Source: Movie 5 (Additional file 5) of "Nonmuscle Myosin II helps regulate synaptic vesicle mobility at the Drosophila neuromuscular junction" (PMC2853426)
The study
The authors alter NMMII, an actin-based motor encoded by zipper, with genetics or a drug in dissected third-instar larvae, and use FRAP (fluorescence recovery after photobleaching) to test whether synaptic vesicle mobility in unstimulated nerve terminals changes.

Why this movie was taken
It is the example for neuronal NMMII overexpression (elavC155Gal4; UAS-sytGFP/+; zipGS50077/+), to be compared with control, RNAi knockdown and heterozygous loss-of-function movies. Green is synaptotagmin-GFP, which marks synaptic vesicles. Single panel, confocal, a type I bouton on muscle 6/7, in saline without added calcium. Sixty images over about two minutes (about 2 s per frame): four baseline scans, then a small rectangle (24 × 30 pixels on the original image) is bleached with high laser power just before the fifth scan. The bleached area is not marked; no scale bar or clock.

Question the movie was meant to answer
After part of the bouton is bleached, does vesicle fluorescence return there, how quickly and how fully, when NMMII is overexpressed?

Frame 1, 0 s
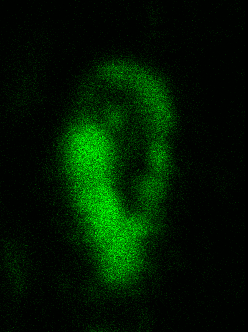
This bouton is a swelling of a motor axon on the larval body-wall muscle, where glutamate-filled vesicles wait to be released. Synaptotagmin, the calcium sensor for release, sits in the vesicle membrane, so syt-GFP reports where vesicles are crowded, although some of it also resides in the plasma membrane. The vesicles form a ring beneath the bouton's membrane around a dim core, which in other work on type I boutons is poor in vesicles and holds cytoskeleton and mitochondria. The ring is uneven: one flank and the adjoining tapered end hold a thick, dense pool, while the opposite side is a thin, patchy rim. Single vesicles are far too small and packed to resolve.

With no added calcium, evoked release should be minimal, so vesicles probably shift by diffusion, by transient tethering to one another and to actin, and perhaps by motor-driven steps. NMMII pulls on actin filaments, so the extra myosin in this neuron could propel vesicles, or it could stiffen the actin network and hold them. Bleaching will mark one patch, and only intact vesicles or syt-GFP arriving from outside can refill it. This is the unbleached baseline; a still image shows where the pool lies but not whether it is moving.

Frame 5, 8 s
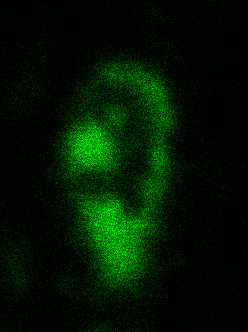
The bleach has destroyed the GFP on vesicles across the middle of the dense flank pool, and those vesicles are presumably still there, only dark. The pool is now split into a labelled cluster on the flank and a labelled mass filling the tapered end, so labelled vesicles can enter the gap from both sides. Through the four baseline scans the pool and rim kept their layout, which fits either tethered vesicles or vesicles trading places evenly; only the bleach can tell these apart.

Both remaining pools are still bright and the gap is still distinct, so syt-GFP has not mixed across the bouton in the moments since the bleach. The opposite rim is also spared, as expected if the damage was local. A faint signal remains in the gap: probably incompletely bleached or out-of-focus vesicles, perhaps with a few early arrivals. This is the low point against which recovery is judged, and it does not yet show what extra NMMII does.

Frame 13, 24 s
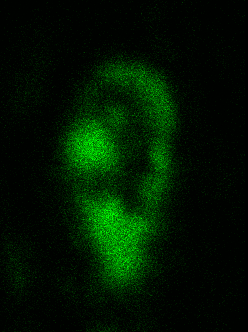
A few labelled vesicles have probably entered the bleached gap, but most of it stays dark. Sixteen seconds after the bleach the patch has regained only about 7% of the fluorescence it lost, once the slow loss of label across the whole bouton is allowed for. Roughly half of that came within a single scan of the bleach, so some may be GFP recovering from a reversible dark state rather than vesicles arriving. The return is greatest at the gap's outer corner next to the flank cluster and weak on the tapered-end side. No stream or bright packet crosses, which fits short, random exchanges better than directed transport, but single motor-driven steps would be invisible here.

Boutons of this type are usually a few micrometres across, so the gap is probably a micrometre or less. Vesicles diffusing freely in cytoplasm should cross that within seconds, so most are probably held back by crowding and by tethers to one another or to actin. Neither bright pool shifts within the bouton or contracts, so the extra NMMII is not visibly dragging the vesicle pool as a whole. The study's control bouton regained over a third of its lost signal in the same time, so exchange here is slow compared with that example.

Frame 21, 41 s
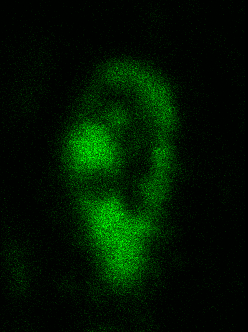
The bleached stretch of the flank pool has stopped gaining measurably, so most vesicles on either side are staying where they were. By 41 s, about half a minute after the bleach, a dim gap still separates the flank cluster from the pool in the tapered end, with only 7-8% of the lost fluorescence regained, the same as at 24 s. The small return lies mainly along the outer flank, where the vesicle ring would normally run. It could be a few vesicles exchanging along the cortex, or syt-GFP diffusing in the plasma membrane, which needs no vesicle movement.

The bright cluster keeps its rounded outline and its place within the bouton, and the opposite rim keeps its patches. Such persistence suggests vesicles held in a meshwork, letting go only occasionally. Extra NMMII is therefore not producing rapid mixing here. The control bouton had refilled about half its loss by this stage, so such slowness is not simply how every resting bouton behaves; one bouton of each kind cannot show that the myosin is the cause.

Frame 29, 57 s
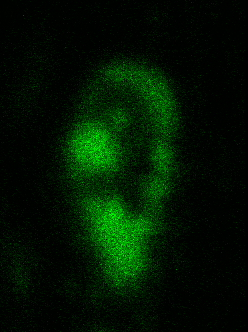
The vesicle pool stays largely locked in place: nearly 50 s after the bleach, the dim gap still divides the flank cluster from the pool in the tapered end. Its raw signal is level, but the rest of the bouton has lost about 6-7% of its label to repeated scanning, so a level signal hides a slight gain. Allowing for that loss, about 9% of the bleached fluorescence has returned, hardly more than at 41 s.

A protein diffusing freely in the plasma membrane would probably have spread across so short a gap by now, so the missing signal most likely belongs to bleached vesicles that have not been replaced. Even the small, faint group of label beside the flank cluster, toward the core, keeps its position, as expected if tethering restrains small groups as well as the dense pools. Slow exchange and a truly immobile fraction still look alike here.

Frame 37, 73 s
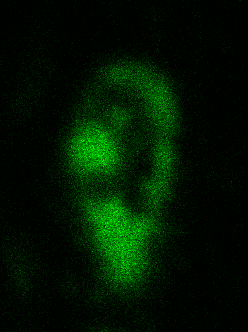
The vesicle pool remains mostly in place, with only a trickle of labelled vesicles probably entering the bleached stretch. About 65 s after the bleach, the dim gap still separates the flank cluster from the pool in the tapered end. Its raw signal holds steady while the opposite rim and both bright pools each fade by about 2% over these 16 s, as repeated scanning would cause, so the corrected return edges up to about 11%. Exchange should also carry dark vesicles out into the neighbouring pools, yet the cluster's edge facing the gap does not visibly fade or recede, so little trading seems to be occurring across that boundary.

Extra NMMII heavy chain need not mean proportionally more pulling: in other cells the motor works only when paired with light chains and activated by regulatory light-chain phosphorylation. In this resting terminal, much of the added myosin may therefore be idle, or it may be crosslinking actin; the movie cannot distinguish these.

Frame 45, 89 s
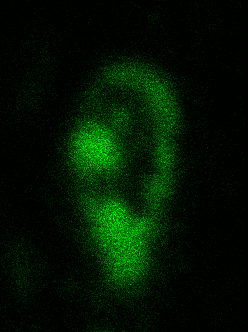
The vesicles on either side of the bleach are still holding their places, and the bouton has not measurably refilled over these 16 s. About 80 s after the bleach, the dim gap still separates the flank cluster from the pool in the tapered end, with the return steady at about 11% of what was lost. The gap's outer edge has gained more than its inner side since the bleach, so a trickle along the cortex is likely, whether of vesicles or of syt-GFP in the plasma membrane.

So little refilling, despite bright pools so close by, makes a large, long-held fraction more likely than a pool exchanging at a moderate pace. Part of any freely mobile minority may have entered early, in the small rise just after the bleach. Candidate restraints include actin and synapsin, which links vesicles in other terminals; extra NMMII could tighten an actin network by crosslinking it. That remains a guess. The control bouton had regained nearly two thirds of its loss by this time, so resting vesicles can move much more than these do.

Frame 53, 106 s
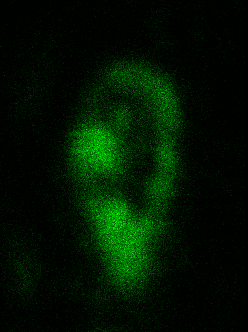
The vesicle pool is still largely held in place: nearly 100 s after the bleach the gap has regained only about 13% of its lost fluorescence. A dim band still divides the flank cluster from the pool in the tapered end. Its weak signal, strongest toward the outer flank and the cluster, wavers between scans but has crept upward relative to the fading bouton. The small changes in the tapered pool's edge and in the rim beside it come and go, so they are not evidence of vesicles migrating.

The whole bouton has drifted sideways by roughly 7% of its width, probably because the preparation moved, while the cluster, rim patches and faint group near the core keep their places relative to one another and the edges stay as sharp. Drift is therefore not hiding a large recovery. Persistent tethering remains the simplest explanation. The intense bleaching light could itself have crosslinked proteins in the gap and blocked entry, but the control bouton, bleached to a similar depth, refilled most of its loss, so light damage alone is an unlikely reason.

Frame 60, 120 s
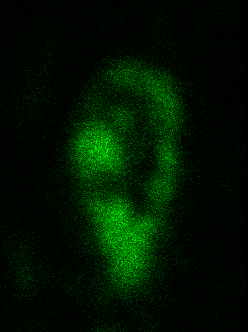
The resting vesicle pool ends the movie much as the bleach left it: most vesicles stay put, and nearly two minutes after the bleach a dim gap still separates the flank cluster from the pool in the tapered end. About 14% of the lost fluorescence has returned, after allowing for the 13-14% of label the whole bouton lost to scanning. The small gain reaches the middle of the gap and is largest beside the cluster and along the outer flank, while neither neighbouring pool extends into it.

So in this bouton with extra NMMII, vesicle fluorescence returns slowly and very incompletely. Resting vesicles at this synapse are normally mobile (PMC4111356), and the study's control bouton regained about 65% in the same time, so the restraint here is stronger than rest alone would explain. Extra NMMII could be crosslinking actin around vesicles, or upsetting a balance of actin tension and turnover that normally lets them move. The knockdown example also recovers poorly (nearly 30%) and the heterozygous one about as well as control, which fits a need for a balanced NMMII level; single boutons cannot establish it.

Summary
In this resting motor-nerve bouton, glutamate vesicles lie beneath the membrane around a vesicle-poor core, most densely along one flank and into the tapered end. Syt-GFP shows where they are, and through the baseline scans (0-6 s) this layout held. At about 8 s the bleach cut the middle of the flank pool to about 38% of its starting signal, leaving a labelled cluster on one side and the tapered-end pool on the other. The patch then regained little: about 7% of its loss by 24 s, 9% by 57 s and 14% by 120 s, with the gain largest beside the cluster and along the outer flank. The raw signal looks level because repeated scanning dimmed the whole bouton by 13-14%. The bouton also drifted sideways by about 8% of its width, probably with the preparation, while the cluster, rim and faint group near the core kept their relative places. Most vesicles therefore seem restrained, probably by crowding and tethers to one another or to actin.

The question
Vesicle fluorescence returns slowly and very incompletely in this NMMII-overexpressing bouton: about 14% of the loss in nearly two minutes, still creeping up at the end. Roughly a quarter of that came within one scan of the bleach and may partly be GFP recovering from a dark state. Measured the same way, the study's control bouton regained about 65%, mostly within 40 s, and the heterozygous loss-of-function bouton about 69%; the RNAi bouton regained nearly 30% and the ML-9-treated one 12%. So resting vesicles are not always this immobile, and these examples fit reduced mobility with either too much NMMII or a strong loss of its activity. Each is one bouton, differing in shape and in where the bleach fell, so they cannot show that extra NMMII causes the restraint, or whether it acts by crosslinking actin or by other means. That needs many boutons per genotype.

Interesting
1. The vesicle pool is lopsided, dense on one flank and thin opposite, throughout. Vesicles may gather around particular active zones or an uneven actin scaffold. The asymmetry is clear in this plane, its cause unknown. Z-stacks with Bruchpilot and actin markers, with and without latrunculin, would test it.

2. A small, faint group of syt-GFP beside the cluster, toward the core, persists from 0 to 120 s, fading only as much as the rest of the bouton. It could be tethered vesicles, an endosome, or out-of-focus pool. I am confident it persists, not what it is. Rab5 co-labelling and electron microscopy would help.

3. The gap refills unevenly: its cluster-facing side regained about 20% of its loss and its outer edge 18%, against 7-9% on the core and tapered-end sides. Label may pass along the cortex, as a few vesicles or as syt-GFP in the plasma membrane, or the cluster's vesicles may be less tightly held. I am fairly confident of the unevenness, not of its cause. Faster FRAP alongside a membrane-only GFP, plus bleaching in fixed boutons, would separate these.

